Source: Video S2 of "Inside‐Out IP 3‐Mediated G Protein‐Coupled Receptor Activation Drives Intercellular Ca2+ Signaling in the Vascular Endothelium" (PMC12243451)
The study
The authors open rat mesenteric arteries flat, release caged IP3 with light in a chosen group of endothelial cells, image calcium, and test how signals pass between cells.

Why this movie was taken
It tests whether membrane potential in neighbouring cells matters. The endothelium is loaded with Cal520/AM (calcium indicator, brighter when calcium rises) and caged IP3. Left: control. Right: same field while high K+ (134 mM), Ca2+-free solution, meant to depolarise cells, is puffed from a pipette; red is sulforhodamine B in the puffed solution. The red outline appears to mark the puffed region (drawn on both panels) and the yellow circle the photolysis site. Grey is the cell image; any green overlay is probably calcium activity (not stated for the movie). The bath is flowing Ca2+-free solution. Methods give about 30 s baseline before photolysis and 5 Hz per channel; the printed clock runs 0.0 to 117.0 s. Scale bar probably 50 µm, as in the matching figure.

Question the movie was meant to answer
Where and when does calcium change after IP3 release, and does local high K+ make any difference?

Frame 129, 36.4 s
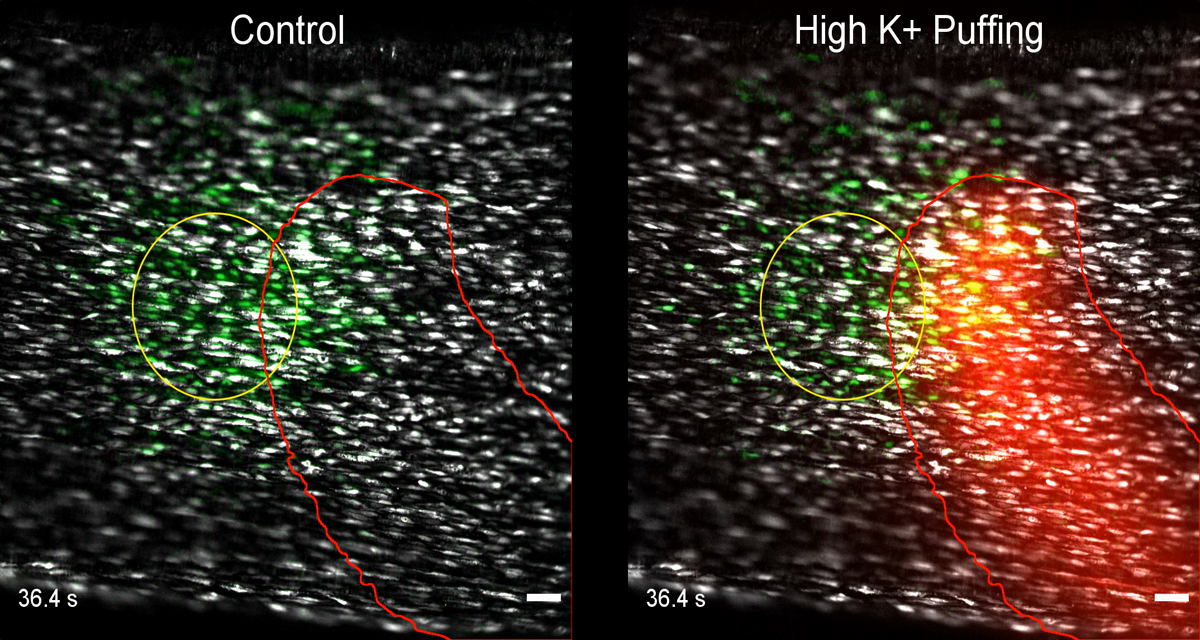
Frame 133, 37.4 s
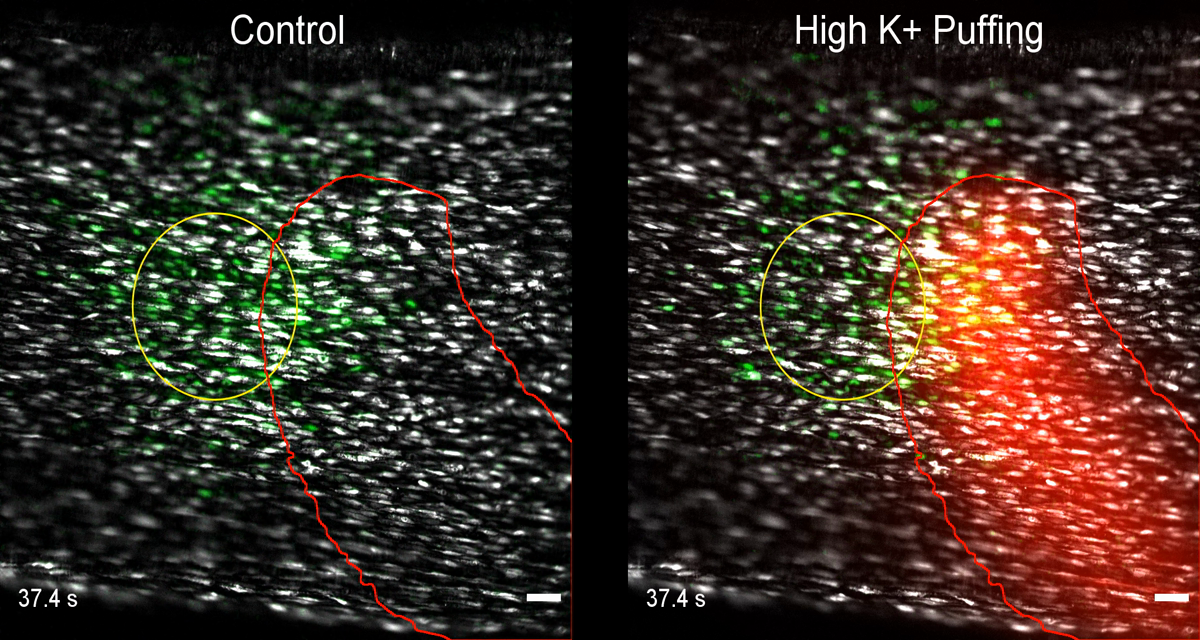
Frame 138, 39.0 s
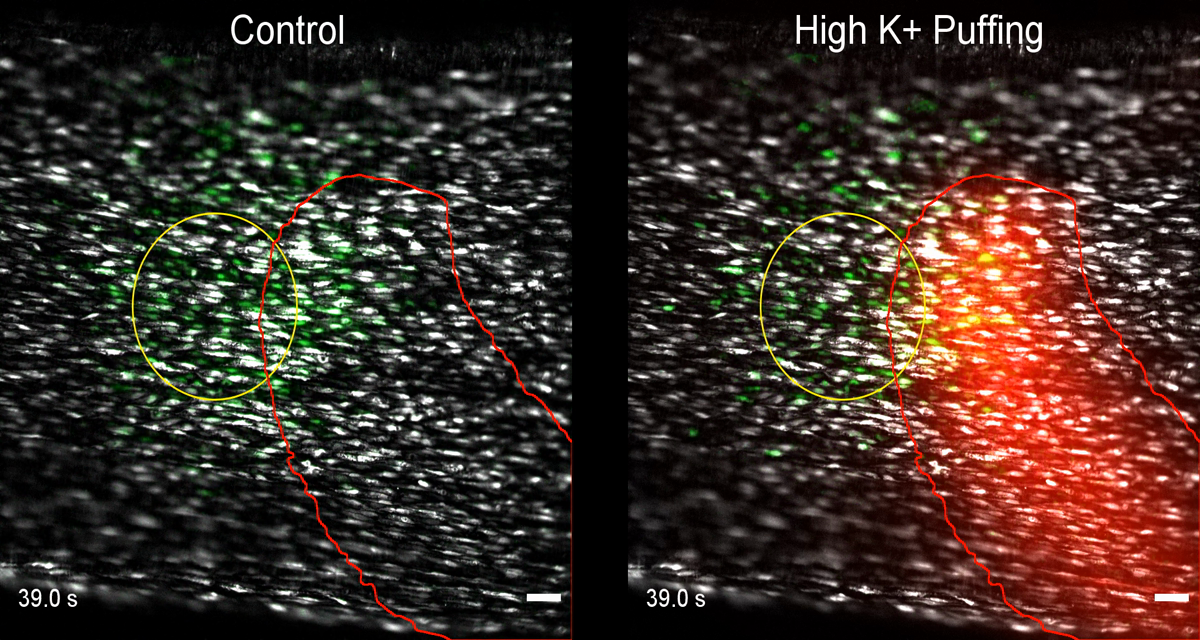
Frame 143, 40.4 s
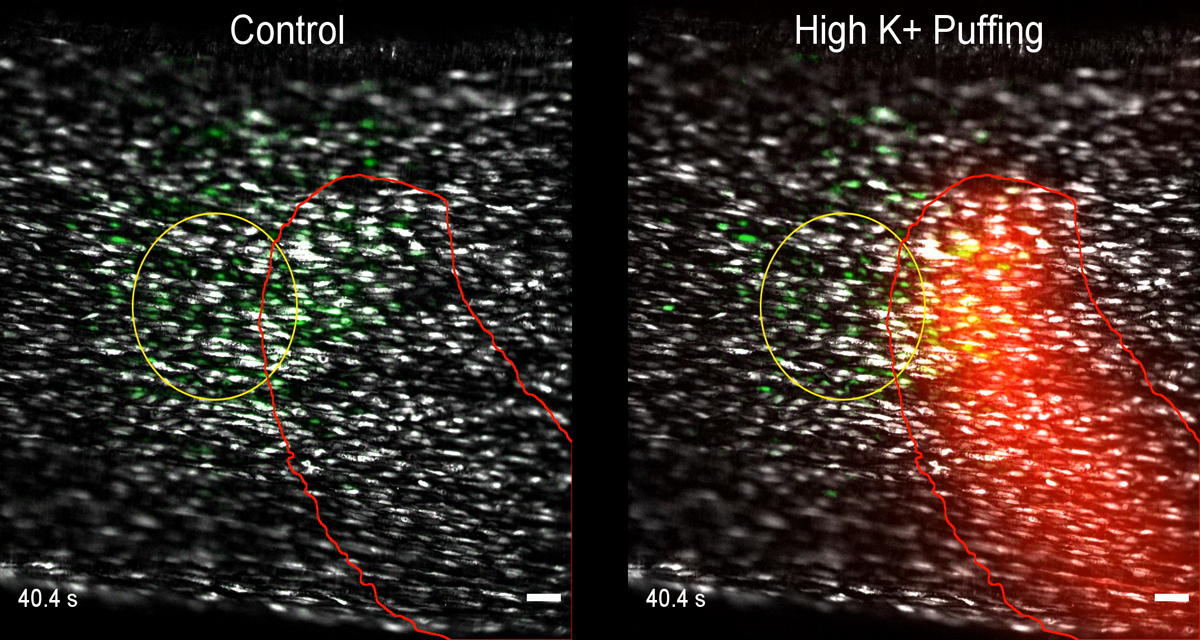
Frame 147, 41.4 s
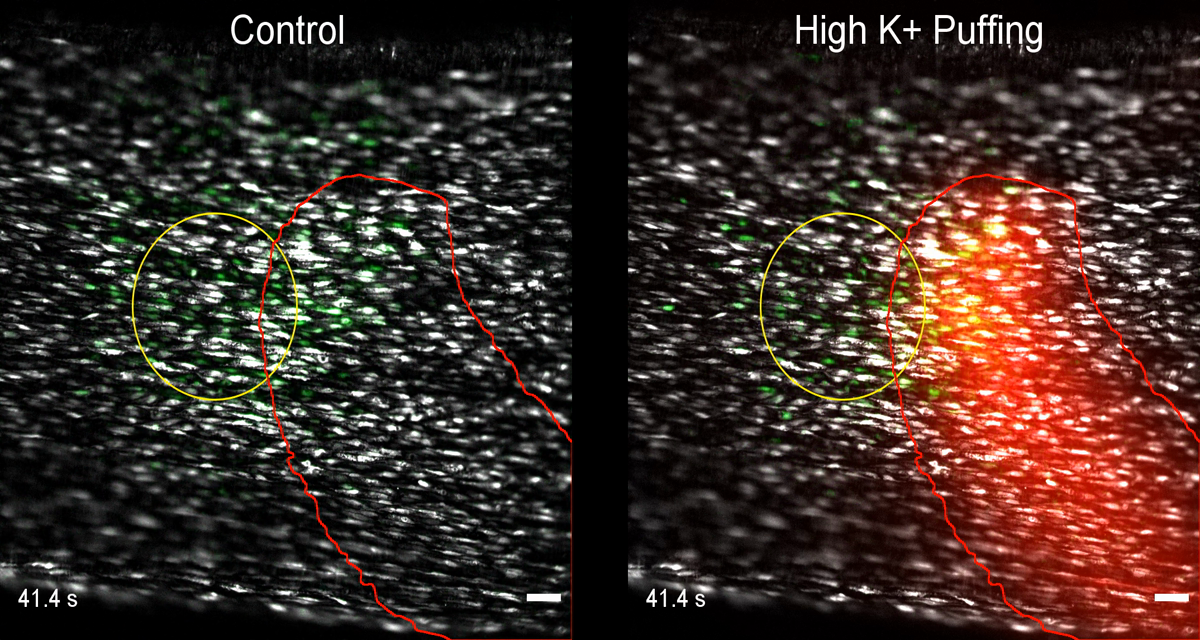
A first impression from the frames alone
Late releases do not recruit neighbours, although the first response reached far. Seen: the first response covers cells about 70-180 µm beyond the circle (if the bar is 50 µm), yet the later releases stay in single cells or small groups with no front. Inference: a Ca2+ rise in one cell is not enough to pass the signal on. Long-range spread may need many cells releasing together, a large IP3 load, or a messenger that later becomes depleted. That suggests a non-regenerative signal with a threshold of source size or strength.

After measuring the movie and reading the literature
Later calcium pulses rarely recruit neighbouring cells
After a burst of IP3 sends a calcium response across an artery's lining, many outlying cells keep pulsing for tens of seconds, and in four of five recordings tested these later pulses did not detectably set off the cells next to them.

Three tests the explanation needs could not be run: source size never varies, IP3 was not measured, and no resting neighbour was available as receiver. What follows is a count, with an inferred cause.

The lining of an artery answers a local burst of IP3 with a wave of calcium. The first reader noticed cells releasing calcium long afterwards, apparently alone, and inferred a non-regenerative signal with a threshold. In the control panel all cells within 210 µm of the centre of a 121 µm-radius circle responded, and arrival lengthened from about 0.3 to 3 s between 210 and 360 µm. Much of the spread was already complete in the first frame, perhaps because, as in Video S1, the laser scans for about 1.6 s; that link is inference.

From frame 129 to 282, 195 of 468 cells produced 338 further transients, nearly all outside the circle and about 8 s apart, with none at baseline. Pairs within 40 µm and 1 s occurred 1.02 times as often as in shuffled data, and 0.92 times with high K+; had one event in five triggered a neighbour, the control ratio would have been about 1.42. S3 and S1 controls gave 1.11 and 1.05, within their nulls. Average neighbour calcium showed no rise. That is four of five panels.

Several measurements went the other way. The Gq-blocked panel gave 1.21, outside its null. Less strict merging of regions gave 1.15 and the later window 1.27, both p=0.07 and both compatible with 10% recruitment. Groups of three or more events numbered 33 against 23 expected. The excess is mainly at zero lag under 22 µm, as split cells would give, but strict merging could also remove truly coupled pairs. The statistic found the real first wave only modestly (1.16). I therefore claim recruitment below about 10%, not zero.

The simplest reading is that the first wave leaves IP3 in receiving cells, which then oscillate alone, and that a calcium spike is not the message. The paper supports this independently: buffering calcium at the source leaves a wave beyond it, while blocking phospholipase C or Gq/11 stops it. This is compatible with a regenerative IP3 relay, so the reader's non-regenerative and source-size claims do not follow. Refractory neighbours remain a rival.

The paper plots late transients (Figures 1C, 3A, 4A) without, as far as I found, discussing them. Earlier work already reported that basal events rarely spread. New here is a bounded count after an IP3 wave.

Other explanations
1. Source-size or IP3-load threshold (about 15%). For: many cells released together only at the start. Against: nothing in these movies tests it.
2. Receivers refractory, or stores or PIP2 run down (about 15%). For: neighbours have just responded; S2 bath is Ca2+-free. Against: the same cells refire about every 8 s, and S1 control, recorded in PSS, and S3 control give the same null.
3. Weak real coupling, up to about 10% per event, or slower than 2 s (about 10%). For: p=0.07 results and excess small clusters. Against: pairs peak at zero lag and under 22 µm, as split cells would; lost with strict merging, though that step could remove true pairs.
4. Display or compression artefact producing the events (under 5%). Against: no S2 baseline events at these thresholds, rises of about 33 grey levels lasting 2-3 s.
5. The contrast with the first response is exaggerated because spread or stray light occurred during laser scanning. For: responses already reach about 210 µm in frame 103; the S1 laser sweeps the circle for about 1.6 s. Cutting of such frames from S2 is inference. Against as a full account: later arrivals from 210 to 360 µm over 3 s.

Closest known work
Nearest: PMC6341391 (passages opened): basal IP3-receptor Ca2+ events in the same tissue appear to spread to neighbours only 'on rare occasions'. Same: single-cell release without recruitment. Differs: unstimulated cells, no statistical neighbour test in the passages read.
PMC12243451 (source, opened): Ca2+ not needed for spread; late transients plotted but not analysed.
PMC9170162 (passages opened): same tissue; pairwise cross-correlation within ±2.5 s under agonists finds correlated networks, and uncaged IP3 waves; late post-uncaging spikes not described there.
PMC6409003 (passages opened): corneal endothelial oscillations with a wound wave, linked to IP3; no independence test seen.
PMC2928752 (passages opened): astrocyte theory in which IP3 must pass a threshold in the next cell.
PMC9328419 (passages opened): graded uncaging in this tissue; no neighbour test seen.
PMC13738708 (search listing only): injury wave stops at 197 µm.
Left as new: a count and an upper bound on neighbour recruitment by late spikes after an IP3 wave.

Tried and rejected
Low-threshold analysis of the high K+ panel produced 16 baseline events and many likely false late events from compression under the red overlay; threshold raised. Pair counts without far-distance normalisation showed excess at almost all distances, read as field-wide co-fluctuation. A first run on S3 gave no output; a strict noise filter kept 84 S3 control cells; redone in a check. Not run: the BAPTA panel; a source-size test, which no movie permits; an anatomical segmentation that could separate split cells from coupled neighbours.

